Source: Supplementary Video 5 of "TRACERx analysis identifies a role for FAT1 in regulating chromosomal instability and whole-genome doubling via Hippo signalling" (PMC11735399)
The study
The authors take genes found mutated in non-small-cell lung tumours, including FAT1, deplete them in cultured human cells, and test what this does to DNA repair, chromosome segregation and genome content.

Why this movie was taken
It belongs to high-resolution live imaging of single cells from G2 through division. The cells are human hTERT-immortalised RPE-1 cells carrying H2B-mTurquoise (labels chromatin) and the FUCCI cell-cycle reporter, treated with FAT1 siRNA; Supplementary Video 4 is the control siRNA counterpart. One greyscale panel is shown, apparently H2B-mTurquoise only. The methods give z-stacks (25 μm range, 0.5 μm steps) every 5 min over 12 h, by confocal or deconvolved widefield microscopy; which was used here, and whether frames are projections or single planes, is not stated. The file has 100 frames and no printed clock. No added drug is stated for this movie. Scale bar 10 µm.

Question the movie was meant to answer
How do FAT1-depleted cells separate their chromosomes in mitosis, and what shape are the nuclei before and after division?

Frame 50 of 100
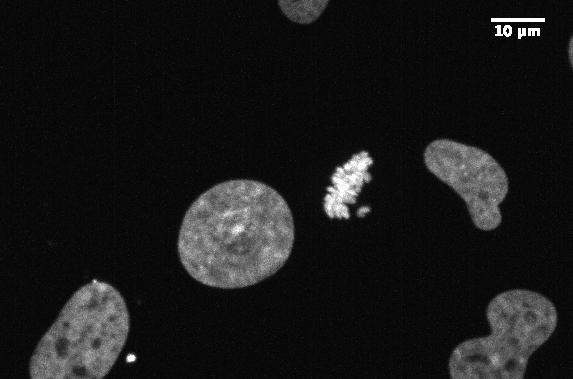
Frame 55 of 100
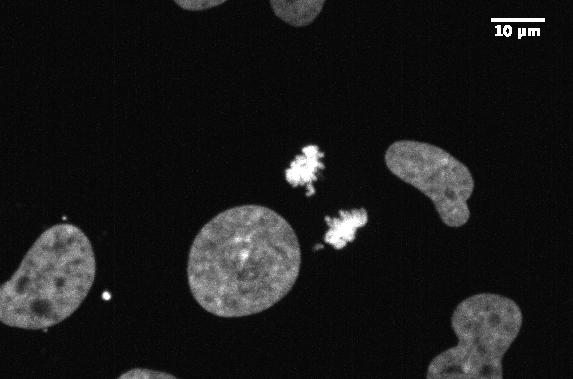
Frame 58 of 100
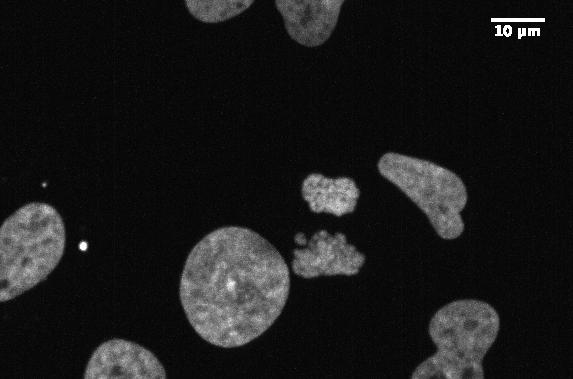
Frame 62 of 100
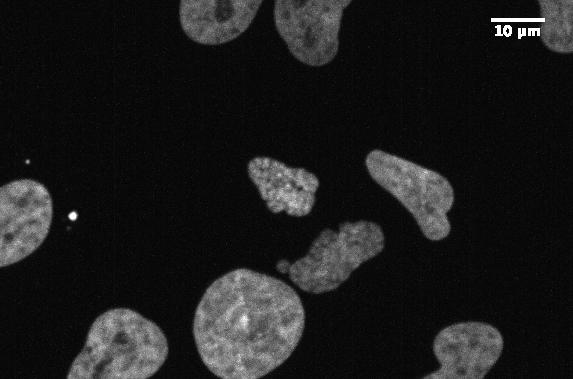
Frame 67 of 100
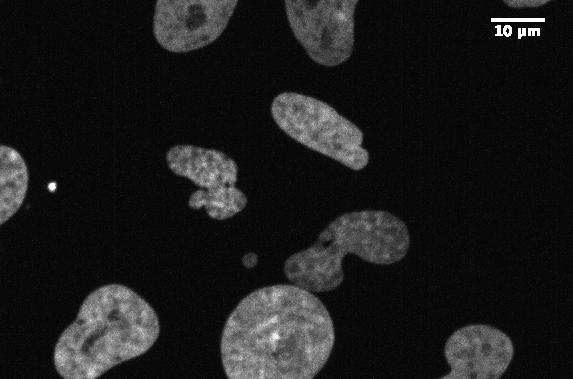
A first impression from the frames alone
The last chromosome to align lies on the side and plate end where the later micronucleus arises. Seen: one body remains off the plate in frames 49-51, ending near the plate's lower end on the side of the future dimmer daughter. It joins shortly before anaphase, and a small body then lies beside that same daughter's set, near that plate end, and becomes a separate sphere. Known: late-aligning chromosomes can lag in anaphase. Inference: the straggler was probably the source, perhaps carrying an uncorrected merotelic attachment. If both chromatids stayed on one side, the dimmer daughter would gain a copy. Five-minute sampling breaks the direct track.

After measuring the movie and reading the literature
Late-aligning chromosome may have become the micronucleus
In one FAT1-depleted cell, the last chromosome to reach the middle of the dividing cell sat on the same side and at the same end where a small piece of chromatin was soon left out of a daughter nucleus as a micronucleus, but the movie does not show that the two are the same chromosome.

First, what is missing. Showing that the last chromosome to align became the micronucleus needs an unbroken track through anaphase onset, and the mechanism needs centromere and spindle markers. None exists here. There is one high-resolution FAT1 siRNA division and one control, so nothing can be said about FAT1.

What is seen is sound. Most chromosomes are on the plate by about frame 47, but one stays off it. It is a separate object in frames 49 to 52, 4.3 to 5.0 µm from the plate's midline, and comes to lie toward the plate's lower end. It is no longer separate in frame 53, and in frame 54 the sets have parted with strands between them. In frame 55 a small chromatin body appears beside the later dimmer daughter, on the straggler's side and at its end, 5.7 µm lateral. It is well above noise, merges in projection with the daughter's edge in frames 60-61, and separates as a sphere. The control has neither straggler nor body.

Are they the same chromosome? I put this at about one half. Side and end agree, but chance would give that about one time in four. The body carries about a third to just over half of the straggler's signal, near that of one chromatid, which argues against both sisters being in it. Several measurements do not help: the polar corner in frame 54 is unexceptional, the body's signal nearly doubles between frames 55 and 58, and the ratio of the two sets changes sign, so gain of a copy is untested. The main rival is a fragment from a bridge. The paper's Fig. 4 makes it stronger, since acentric micronuclei exceed centromeric ones after FAT1 loss under replication stress. The body's place at the outer corner, not between the sets, makes it weaker.

The merotelic reading is unsupported. A laggard should trail near the midzone; this body is first level with its set and far to the side, and only later lies toward the other daughter. Loss at the spindle edge fits as well.

The paper uses this experiment for bridges and nuclear shape (Ext. Data Fig. 8b), shows no obvious general prometaphase delay and counts micronuclei in populations, without scoring alignment in what I read. Late alignment leading to lagging and micronuclei is already published with marked chromosomes (PMC6359495) and polar chromosomes (PMC9300461). What remains new is one unmarked example.

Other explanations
1) Acentric or broken fragment, for example from a frame-54 bridge: about 28%. For: strands are visible and the leftmost ends near this set's left edge; the body is dim in frame 55; in Fig. 4f,g acentric micronuclei exceed centromeric after FAT1 loss in U2OS and A549 under replication stress. Against: it appears at the outer corner level with the set, not between the sets; its later signal is about an average chromatid; no drug is stated for this movie.
2) A different chromosome, lagging at the plate edge independently of the straggler: about 15%. For: the identity gap. Against: the match of side and end.
3) Both straggler chromatids in the body: about 5%. Against: body signal only 0.3-0.6 of the straggler's.
4) Debris or part of the neighbouring nucleus: about 2%. Against: it goes on as a round chromatin sphere moving with the daughter; the bright debris specks are separate objects.

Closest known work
Nearest, PMC6359495 (opened): delayed alignment and shortened metaphase raise lagging chromosomes and micronuclei, and photoactivated late-aligning chromosomes lag more often. Same sequence, directly marked; differs in HeLa/HCT116 with Kid/KIF4A depletion or CENP-E inhibition, and Kid loss gave no significant rise in RPE-1 missegregation. What is left as new: only one unmarked example in a FAT1-depleted RPE-1 cell.
PMC9300461 (opened): peripheral and polar chromosomes congress late and missegregate more in untransformed cells under Cpd-5; no FAT1.
PMC10082326 (opened): review citing Gomes et al. 2022 that misaligned chromosomes satisfying the checkpoint often missegregate without lagging and are most likely to form micronuclei; Gomes itself was not found.
PMC9066052 (opened): in RPE-1 with CENP-E inhibition, misaligned chromosomes outside the exclusion zone delay mitosis and form micronuclei.
PMC10035514 (opened): misaligned chromosomes are a major CIN source in breast cancer but form fewer micronuclei than lagging ones, which counts against a strong prior.
A search for FAT1 with congression returned nothing on FAT1.

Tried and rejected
The frame-54 polar corner as a link between straggler and body: rejected, not exceptional. Body as the whole straggler: signal too low. Unequal set signal as a test for gain: rejected, sign changes between frames. Summed intensity as exact DNA content: rejected, overlaps do not sum. Duplicate frames, saturation, specks and debris checked. Videos 1-3 rejected as replicates for resolution.

